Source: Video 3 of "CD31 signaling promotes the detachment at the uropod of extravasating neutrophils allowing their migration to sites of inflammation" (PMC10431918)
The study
The authors ask what CD31 (Pecam1), a signalling receptor on leukocytes and endothelial cells, does in neutrophils during inflammation, using cultured cells, mutant mice and live imaging in mouse tissue.

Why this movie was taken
It is the treated half of a pair; Video 2 shows the same model without the drug. An anaesthetised Lyz2-GFP mouse received IL-1β in the ear skin to cause inflammation, plus a CD31 agonist peptide (P8RI) intended to enhance CD31 signalling. Two-photon microscopy shows a post-capillary venule about 1 h after IL-1β. Green: GFP in myelomonocytic cells, with neutrophils the largest share of the brightest cells. Blue: collagen fibres, by second harmonic generation. Single panel. The printed clock runs from 0 to about 33 min 37 s, although the methods state 15–20 min of imaging per time point. Scale bar 50 µm. No label in the frames names the treatment; that comes from the caption.

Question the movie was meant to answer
How do the green cells in and around the venule behave, in position, shape and movement, when the CD31 agonist is present?

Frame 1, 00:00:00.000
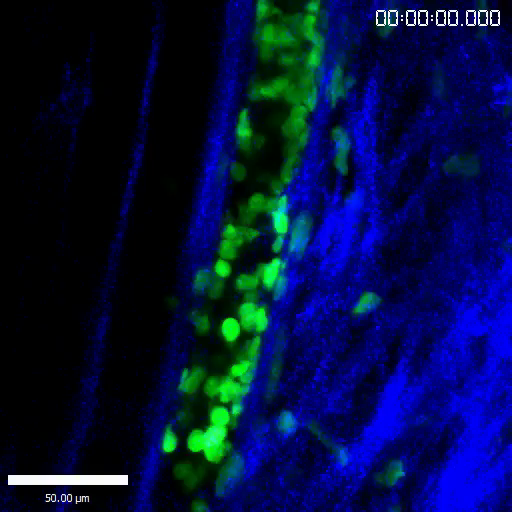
Inflamed skin recruits neutrophils through post-capillary venules like this one. From other work, IL-1β makes the endothelium display selectins and integrin ligands, so neutrophils roll, arrest, flatten, crawl along the wall, then squeeze through endothelium, pericytes and basement membrane into the collagen-rich dermis. CD31 sits on both leukocytes and endothelial junctions. The movie asks how an agonist peptide affects these steps, since CD31 signalling could alter adhesion, detachment or crossing.

About an hour after IL-1β, the venule is already loaded with GFP-bright leukocytes, most of them probably neutrophils. They crowd a channel roughly 25–30 µm wide, flanked by collagen, and many line its wall, as expected for margination, though a still cannot separate arrested cells from rolling ones. Many individual cells are compact and round, about 7–8 µm across, and several cluster together; others lie elongated along the wall, a shape that suggests spreading or crawling. The endothelium is unlabelled, so the collagen border only approximates the vessel wall.

Outside, only scattered, dimmer GFP cells lie in the dermis, some elongated and one with a long thin process. These could be resident macrophages, monocytes or neutrophils that have already emigrated. Most of the bright population is therefore still within the vessel.

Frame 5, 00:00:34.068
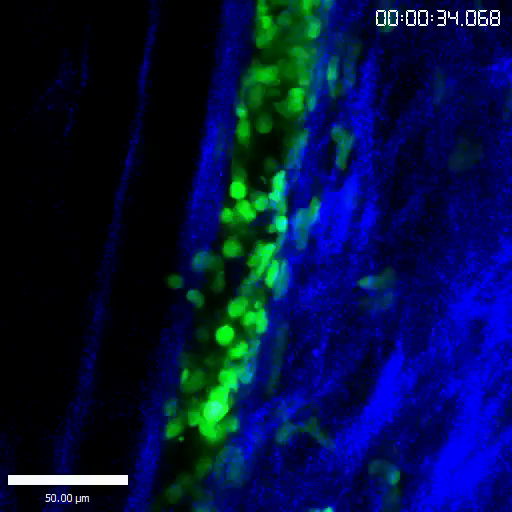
Leukocytes inside the venule rearrange within half a minute while part of the wall-associated population holds its place, so the vessel seems to contain both mobile and adherent cells. Round cells now occupy parts of the upper lumen that were nearly empty, whereas flattened cells persist along the dermal-side wall, as does the dense cluster further down the vessel, though its outline has changed. Firm integrin-mediated arrest probably holds these cells. Freely flowing cells would leave this field within seconds, so the sharply round luminal cells are probably tethered, slowly rolling or caught in sluggish flow; 34 s between frames is too long to track most individuals.

No GFP cell can be followed across the wall. The whole tissue slides roughly 7 µm along the vessel between these two images, but its collagen fibres match closely once that slide is allowed for, so a change of depth is not needed. The new outlines of several dermal cells, including one with a tapered tip, are therefore probably real shape changes in living leukocytes. Without the untreated movie, none of this can be credited to the CD31 agonist.

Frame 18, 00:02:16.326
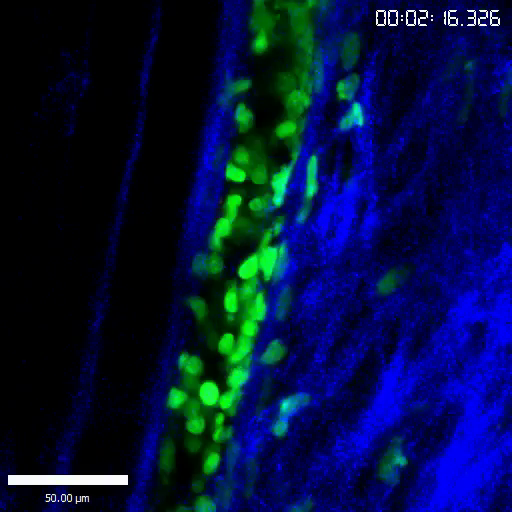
Leukocytes arrested on the dermal-side wall keep their places over this 102 s, while the population filling the lumen turns over. Bright cells near the mid-vessel bend stay almost fixed, so adhesion is firm there. Elsewhere the upper lumen empties, and the dense lower aggregate loosens into separate cells, showing that its members were not permanently bound together. Detachment, slow rolling and crawling could all contribute.

The best candidate for a crossing so far lies just outside the lower wall: a small, dim spot appears about 34 s before the end, then becomes a rounded body roughly 10 µm across. A neutrophil completing diapedesis could look like this, but I see no bridge through the wall, so a cell rising into focus remains possible.

Outside, one perivascular cell shifts along the vessel and stretches to over 25 µm, probably crawling between the wall and collagen. A deeper, branched-looking cell becomes compact, then bends while staying nearly in place. The collagen is fairly steady after the first step, so at least the later shape changes are probably real.

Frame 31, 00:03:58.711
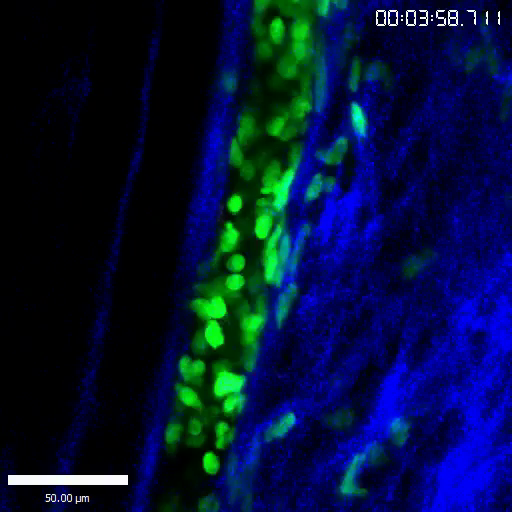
Leukocytes just outside the venule crawl along its outer surface rather than heading straight into the dermis. The rounded cell flagged earlier as a possible crossing extends a tapered process along the wall, then becomes a spindle about 20 µm further along in 102 s (roughly 12 µm/min, if I matched it correctly). A dimmer neighbour advances the same way. In other tissues, neutrophils crawl along pericytes before leaving the venular sheath (PMC9672103); that may be happening here, with actin-driven protrusion at the front. This motility supports a leukocyte reading, but not where the cell came from.

Deeper cells also migrate: one moves about 13 µm away from the vessel, and another advances roughly 19 µm from the lower edge and bends, so some of the dermal population is motile.

Inside, the arrested group at the mid-vessel bend persists, partly elongated along the wall, but the lining below it thins and the upper lumen refills. Adhesion is therefore less lasting there than my last note implied. I see no crossing.

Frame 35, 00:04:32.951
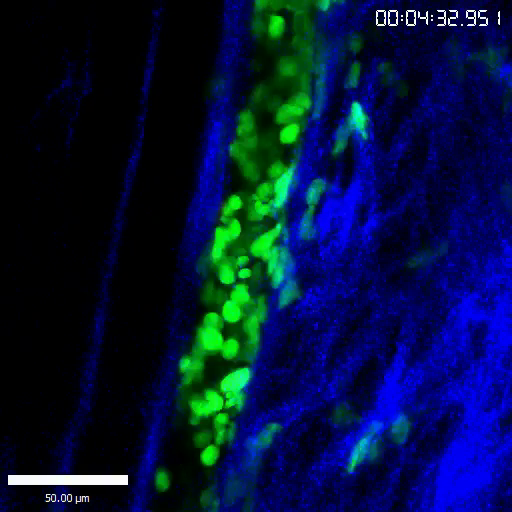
Leukocytes crawling outside the venule do not all keep going outward. Beside the lower vessel, a spindle-shaped cell shifts about 7–8 µm back toward the wall along a collagen strand (if matched correctly, roughly 13 µm/min). Just outside the mid-vessel bend, another spindle broadens into a wedge with little net advance, suggesting that it is pausing or turning. In the deeper tissue, a bent cell straightens, probably by retracting its lower end. My earlier picture of crawling along the outer surface therefore needs to include pauses and reversals.

On the luminal side, two wall-held cells stay put: the elongated cell at the upper bend and the large bright one further down, which changes from angular to smooth and oval. Attachment thus coexists with cytoskeletal remodelling. Between them, one cell tilts and tapers toward the wall beside dimmer cells overlapping the collagen border. This is a plausible site of transmigration, but overlap in depth could look the same, and I see no completed crossing. Round cells in the lumen rearrange again.

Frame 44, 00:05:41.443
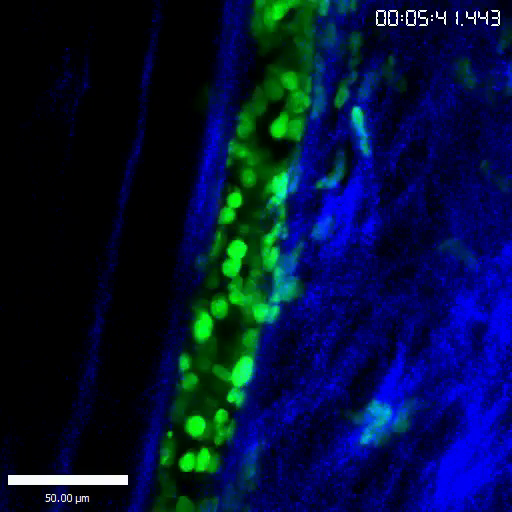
Leukocytes in the lumen are still turning over, while a few hold their wall sites and change shape. The large lower cell swings from oblique to nearly parallel with the wall and shifts only about 5 µm, so it probably pivots or creeps on retained adhesions. The upper-bend cell shortens, and the tilted cell I proposed as crossing is replaced by smaller wall-aligned bodies, with no exit seen, so that reading weakens. A bright body now abuts a dimmer one over the collagen border below the bend. This is a new crossing candidate, but depth overlap could mimic it. GFP bodies that briefly overlapped the opposite collagen border are gone 34 s later; scan distortion could explain them.

Outside, the wedge beside the bend broadens but stays put. An upper dermal cell narrows into a 19 µm rod, while the deep spindle draws up its lower end and rounds against its neighbour. Polarisation and rear retraction thus continue with the agonist present.

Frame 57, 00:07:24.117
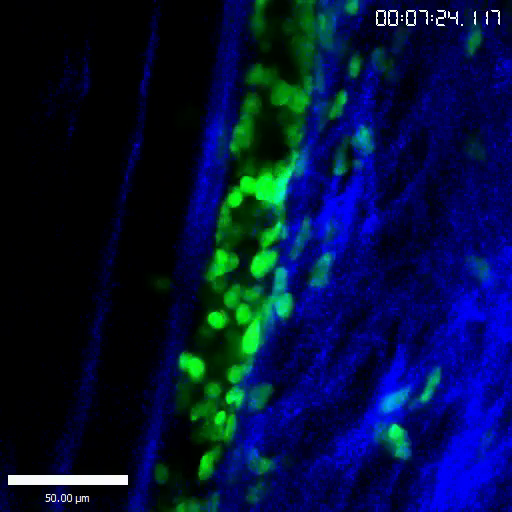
Leukocytes that were packed against the outside of the venule now separate and move into the dermis. The wedge beside the mid-vessel bend first pushes out a pointed tip, then resolves into distinct bodies, one about 10–15 µm farther out. I treated it as one broadening cell, but it was probably several overlapping ones. The deep cluster likewise spreads into three cells, so the agonist has not abolished motility or separation.

The strongest crossing candidate yet is at the lower wall: a small, dim bud appears beside a bright wall cell, then becomes a roughly 10 µm body outside 34 s later. Widening after a narrow passage fits late diapedesis, but the bright neighbour remains, so the source is uncertain and a cell entering focus could look the same.

Inside, the large lower wall cell lengthens and shifts about 13 µm toward the bend, mostly in the last 70 s. Its earlier pivot has become crawling, probably with integrin contacts turning over. Luminal cells also gather into a band across the vessel at the upper bend.

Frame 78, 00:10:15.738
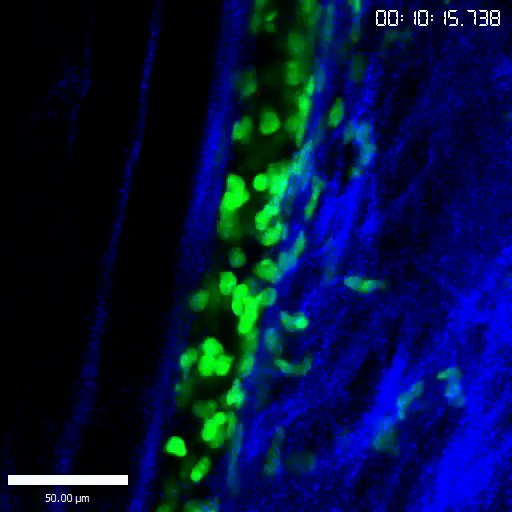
Leukocytes outside the venule now switch from lying along its outer wall to steering into the dermis. One spindle keeps its vessel-parallel alignment for about 70 s, bends into an L, then straightens pointing outward, ending about 18 µm from its start. A new leading edge probably formed at the side and the rear followed. A cell that had held against the wall forms a pointed protrusion, then moves about 9 µm off as a crescent. The lower crossing candidate, if matched correctly, travels about 19 µm and becomes thin and curved, so it is motile, though its origin remains unproven.

A dim sliver beside the large lower wall cell becomes a separate spindle outside. This is another crossing candidate, but a perivascular cell rising into focus would look similar.

Inside, the band across the upper bend breaks up within 34 s, so it was transient crowding. The large wall cell creeps roughly 10 µm farther toward the bend. Leukocytes thus adhere, crawl and disperse with the agonist present; its effect still needs Video 2.

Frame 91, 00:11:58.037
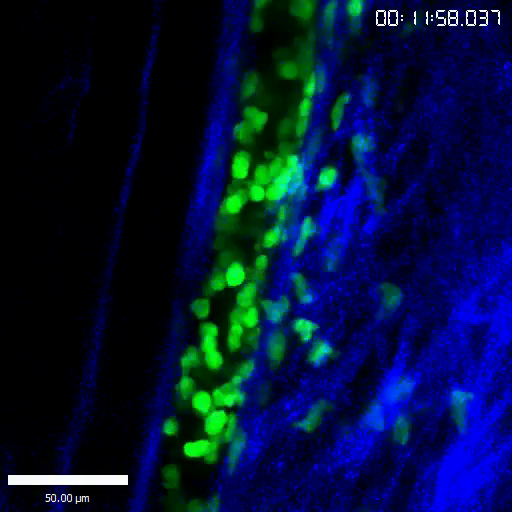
Leukocytes keep dispersing from the venule into the dermis, and those already out alternate between stretching and rounding. Just outside the lower wall, the crescent-shaped cell straightens into an oblique spindle, advances about 12 µm within 70 s, then rounds up and nearly stops. Rear contraction or loss of the leading edge probably explains the pause. If matched correctly, a lower spindle swings outward some 23 µm, while the outward-pointing cell advances roughly 12 µm and broadens into a wedge.

Below the bend, two dimmer cells overlapping the collagen border move clear of it, by about 7–8 µm in one case. They could be completing transmigration or leaving the perivascular sheath. A bright round body beside the upper bend is less convincing, since a nearby spindle may simply have rounded.

Inside, the large creeping wall "cell" resolves into several bodies, so I probably tracked a stack of leukocytes. Elsewhere luminal cells regroup, and a new cluster spans the upper bend, so crowding there recurs.

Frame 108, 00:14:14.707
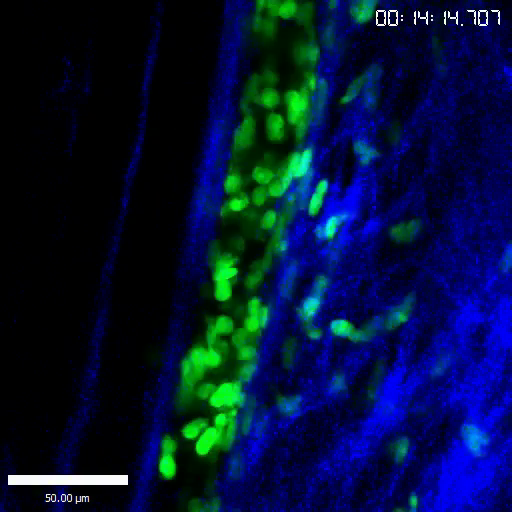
Leukocytes beyond the lower venule wall now stream into the dermis, partly along a shared route. The leading cell of a neighbouring pair stretches from compact to spindle-shaped and covers about 17 µm in 102 s (roughly 10 µm/min), with its companion following through a curved, then rounded, shape. By the end they line up almost end to end with a dimmer, deeper cell. Collagen gaps or a common chemoattractant gradient could align them; relay signalling between neutrophils, known from swarming elsewhere, is only a guess here.

Emigration is not uniform. A dim upper dermal cell travels some 20 µm deeper, whereas two cells nearer the lower wall mostly contort beside each other. The round body beside the upper bend elongates into a 15 µm rod and creeps about 9 µm along the vessel, so it was a motile perivascular cell that had temporarily rounded.

Inside, the cluster spanning the bend loosens while bright cells remain at its dermal-side wall. Luminal cells regroup lower down, but I see no clear new crossing.

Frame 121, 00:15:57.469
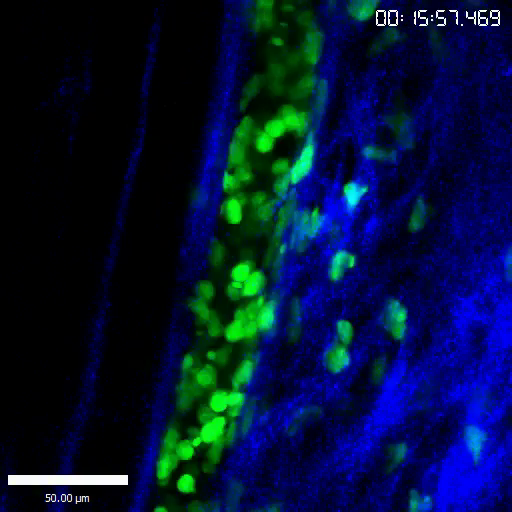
Migration in the dermis now slows and breaks up, so the "stream" I described was a brief alignment and not a lasting flow outward. The leading spindle draws in to a compact body and barely advances, while the cells behind it gather, show several pointed protrusions, then separate into two rounded bodies. Competing protrusions without a dominant front would explain the stall; cell contact or dense collagen could contribute.

Of the two contorting cells, one travels about 13–15 µm along and away from the vessel, while the other probably joined this group. Farther up, a perivascular cell covers roughly 17 µm (10 µm/min) and ends compact and angular, so motility persists elsewhere.

Inside, the elongated cell at the upper bend stays attached. Below it, a wall cell bulges over the collagen border within about 70 s and remains there, a new crossing candidate with no exit seen; depth overlap could mimic it. Luminal cells regroup again.

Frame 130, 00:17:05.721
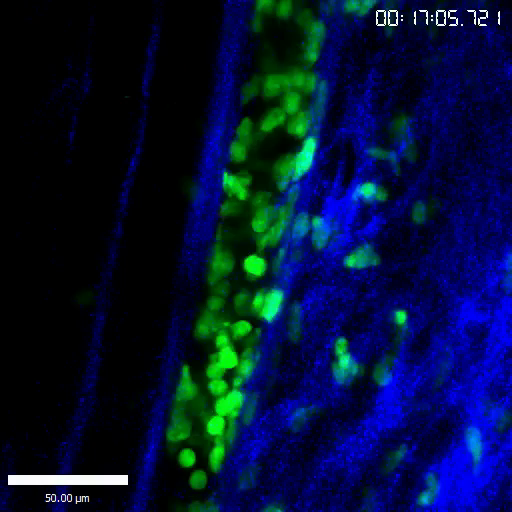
Dermal leukocytes repolarise and move again after the stall. The perivascular cell that was L-shaped beyond the bend spreads sideways, then becomes a wedge about 9 µm farther from the vessel. The compact cell above it shifts outward by roughly 6 µm, while the stalled pair only stretches and re-bunches. The former stream leader shrinks to a bright spot about 5 µm across, joined by a faint strand to a dimmer body some 24 µm away. One cell may be squeezing through collagen and leaving its rear behind, but that dim body was already present, so two overlapping cells are equally plausible.

The wall cell bulging over the collagen border first elongates obliquely from a luminal cluster, then stays as a compact body at the same site after most neighbours leave. This favours firm attachment and keeps it a crossing candidate, still without an exit.

The upper-bend cell also holds. Around these two, luminal cells reshuffle into a band above the bend and a bright column along the lower dermal-side wall, so loose crowding and stable adhesion still coexist.

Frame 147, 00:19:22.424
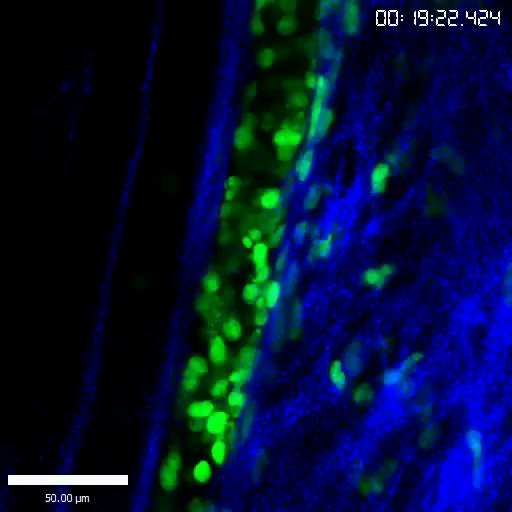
Wall-bound leukocytes at the upper bend lengthen and spread along the vessel axis. By the end, a chain of slender cells lines some 35–40 µm of the collagen border, with dimmer cells over the border above. The single "upper-bend cell" I described was therefore probably several overlapping cells, crawling on the endothelium or already beneath it. Below, the long-standing crossing candidate narrows but stays on the wall; a second dim spindle appears outside beside an existing one, without a visible link to it. Continued crossing is possible, not shown.

In the dermis, the wedge bends, then advances about 10 µm and ends forked, suggesting competing fronts. A dim upper cell travels roughly 18 µm deeper in 102 s, then stalls. The former stream leader's bright spot vanishes within 34 s while its dim partner persists; rear retraction or loss of focus would explain either reading. The stalled pair re-bunches, then separates into a bright body and dimmer neighbours.

Luminal turnover continues, thinning the band above the bend.

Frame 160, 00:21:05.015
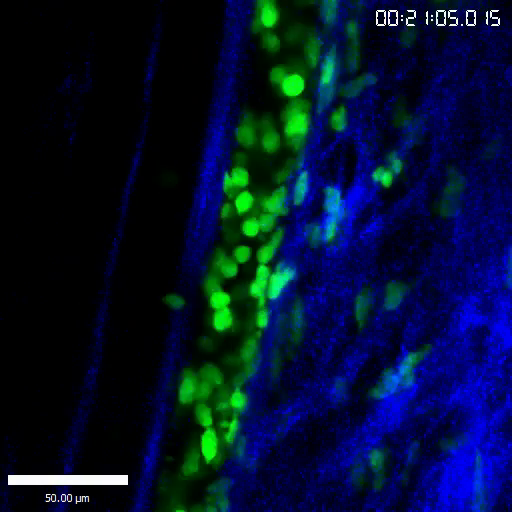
The long-standing crossing candidate now looks like a leukocyte leaving the venule. It first lengthens along the wall, then within the last 34 s broadens into a wedge with a blunt front pointing into the dermis. It ends about 7 µm from its start, over the collagen border and separated by a thin dark line from a file of luminal wall cells. This fits a cell beyond the endothelium, perhaps still in the perivascular sheath; with no wall label, full crossing is unproven.

At the upper bend, the slender chain breaks up: one cell moves about 6 µm outward and rounds, while another appears beyond it as a rod aimed into the dermis. Many of that chain were probably already outside the endothelium.

A GFP cell also appears beyond the opposite collagen border within 34 s and then hardly moves. GFP bodies had shown briefly near this spot before, so an exit point or side branch is possible, with entry into focus as likely.

Deeper, the stalled group disperses. One dim member migrates about 22 µm in 102 s (13 µm/min) to lie beside the forked cell, which itself advances about 10 µm. The group's brightest member dims within about 4 µm of its place, probably leaving focus. Luminal cells keep turning over.

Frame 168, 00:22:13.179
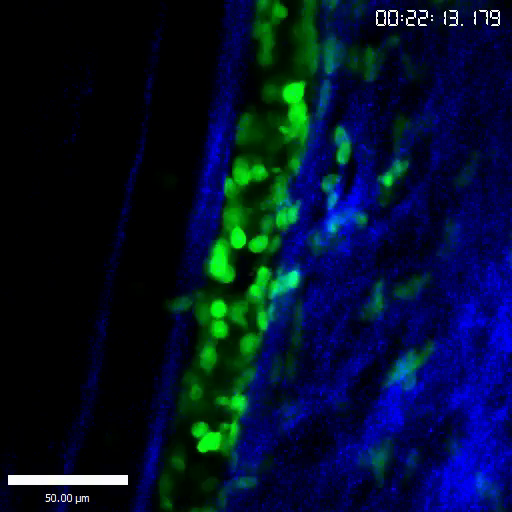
The crossing candidate keeps moving outward but does not break away from the venule. Its bright front turns into the dermis and advances about 3–4 µm, while a dim tail still reaches back beside the file of wall cells, which stays in place. A retained rear is typical of late diapedesis in other tissues, so this strengthens the crossing reading, though the tail could be an underlying cell. Above it, a border spindle slides down the wall, and by the end two compact bodies occupy about that place. It may have rounded against a wall-held cell.

Farther out, a perivascular cell (or overlapping pair) forks within 34 s, then stretches a sideways arm while its upper end thins to a strand, probably testing two paths through collagen. Two deeper cells advance roughly 5 and 8 µm outward.

Beyond the opposite border, the GFP cell I called nearly stationary stretches to about 12 µm toward the vessel, so it is a living, deforming cell; its origin remains unknown. A bright, round luminal cell, about 30 µm above the earlier upper-bend site, has held its place since 21:05 as other luminal cells reshuffle.

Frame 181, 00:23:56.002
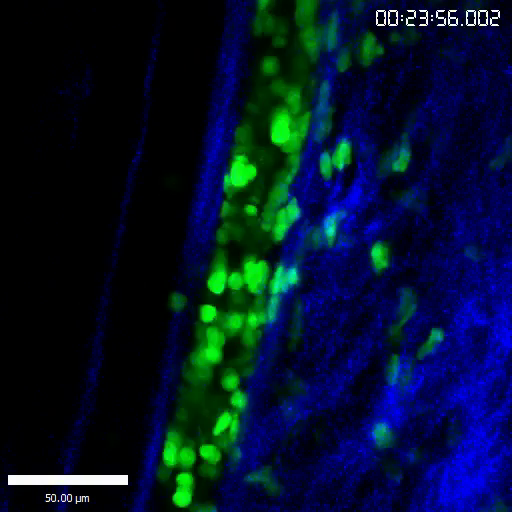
Dermal leukocytes show a clear stretch-and-contract migration cycle with the agonist present. One deeper cell lengthens to a 20 µm rod parallel to the vessel, surges forward, then draws up its rear and rounds, covering about 19 µm overall (roughly 11 µm/min). Front extension followed by actomyosin contraction would explain this. Its neighbour heads the opposite way, so no single direction dominates. In the cluster below, one cell stretches outward and ends as a separate rod.

The crossing candidate stalls. Its bright body stays in place and its dim tail persists while the adjacent luminal cells change, supporting a position outside the lumen, with final detachment still not seen.

The forked perivascular "cell" was at least two cells: the upper part rounds and moves about 6 µm away, while the sideways arm retracts.

Above the bend, the bright round cell that had held its place for just over 2 min leaves in the last 34 s, and a similar body lies about 16 µm down the vessel. It probably detached or crawled, so this short hold was reversible. By contrast, a small round cell on the lower wall has apparently stayed within about 3 µm of one site since about 05:41, some 18 min, so firm arrest can be far more lasting.

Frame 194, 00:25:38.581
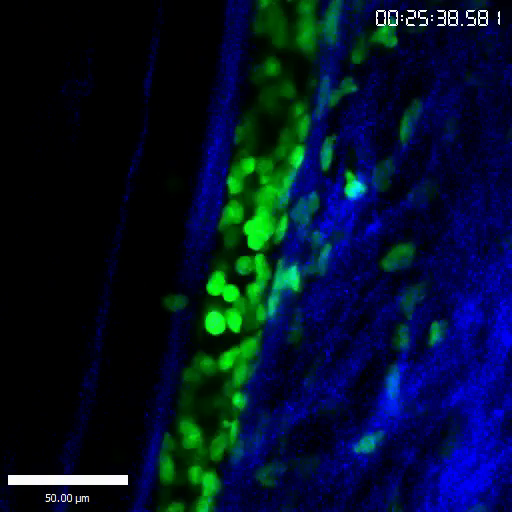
A leukocyte at the mid-vessel wall probably moves outward, giving a second good crossing candidate. From a wall cluster overlapping the collagen border, a dim, broad body emerges over the border about 68 s in, then lies just outside, separated from the wall cells, for an outward shift of roughly 8 µm. A deeper cell entering focus could look similar. The older candidate has not progressed: its bright front and dim tail hold the same site, so leaving the wall is slow or paused.

Outside, one perivascular cell forks, commits to one direction and travels about 14 µm, mostly in the last 68 s, ending compact with a thin trailing rear. A deeper cell first spreads a broad front outward, then its body follows by 7–8 µm. Both suggest front-led migration, but another heads about 15 µm up the vessel, so direction remains mixed.

The round cell that left its place above the bend is apparently some 17 µm farther down after 34 s, then lost; if correctly matched, drifting or slow rolling fits better than crawling.

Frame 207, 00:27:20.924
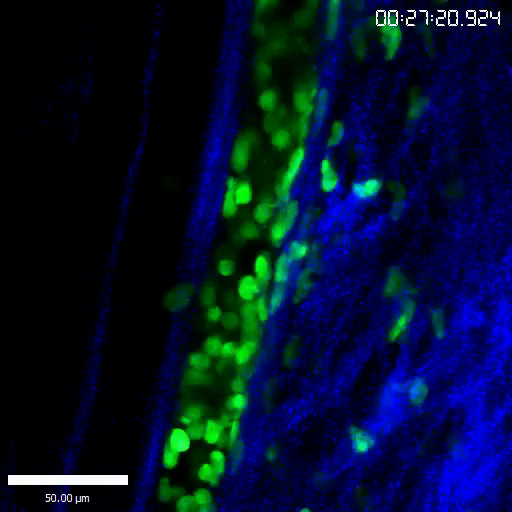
Leukocytes just outside the venule keep moving, but my two crossing candidates now diverge. If matched correctly, the newer one narrows along the wall, hooks its upper end outward, and by the end is a brighter, pear-shaped cell about 16 µm up the vessel, fitting front-led crawling between wall and collagen. The older candidate first seems to send a thin arm into the dermis, though a dim neighbour may supply it. In the last 68 s its bright part realigns along the vessel and ends about 11 µm higher. The "tail" stays behind as a separate-looking spindle, so it was probably another cell and weakens my case for late diapedesis with a retained rear.

Deeper, one cell pulls away from a collagen-rich patch, rounding about 11 µm outward; another becomes a slender rod. Motility and repolarisation therefore continue with the agonist present.

Inside, the bright cluster below the bend is gone within 34 s and other cells refill the gap, while slender cells still line the upper-bend wall, so turnover and adhesion coexist.

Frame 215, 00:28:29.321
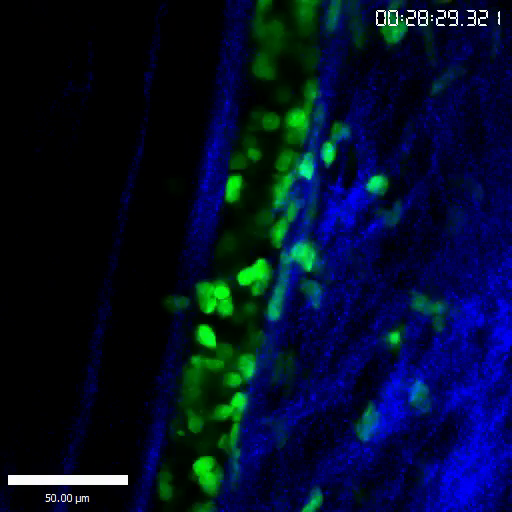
Leukocytes just outside the venule keep extending a front and then pulling up the rear. The pear-shaped cell stretches to a rod about 17 µm long, then rounds roughly 9 µm farther up the vessel. At the older crossing site, a bright cell broadens into a wedge and leans 3–4 µm into the dermis, while a spindle stays along the wall. The strand joining them thins, so this is either one cell with a held rear or, more likely, two separating cells.

At the upper bend, the bright slender wall cell disappears in the last 34 s as a rounded body brightens over the collagen border. It may have contracted or begun crossing, but a perivascular cell rounding up would look alike.

Deeper, one cell becomes a slender rod and moves about 16 µm outward, whereas another rod shrinks to a 6 µm spot, probably rounding or leaving focus. Luminal cells regroup into compact clusters with cleared space between them, so the crowding is still reversible.

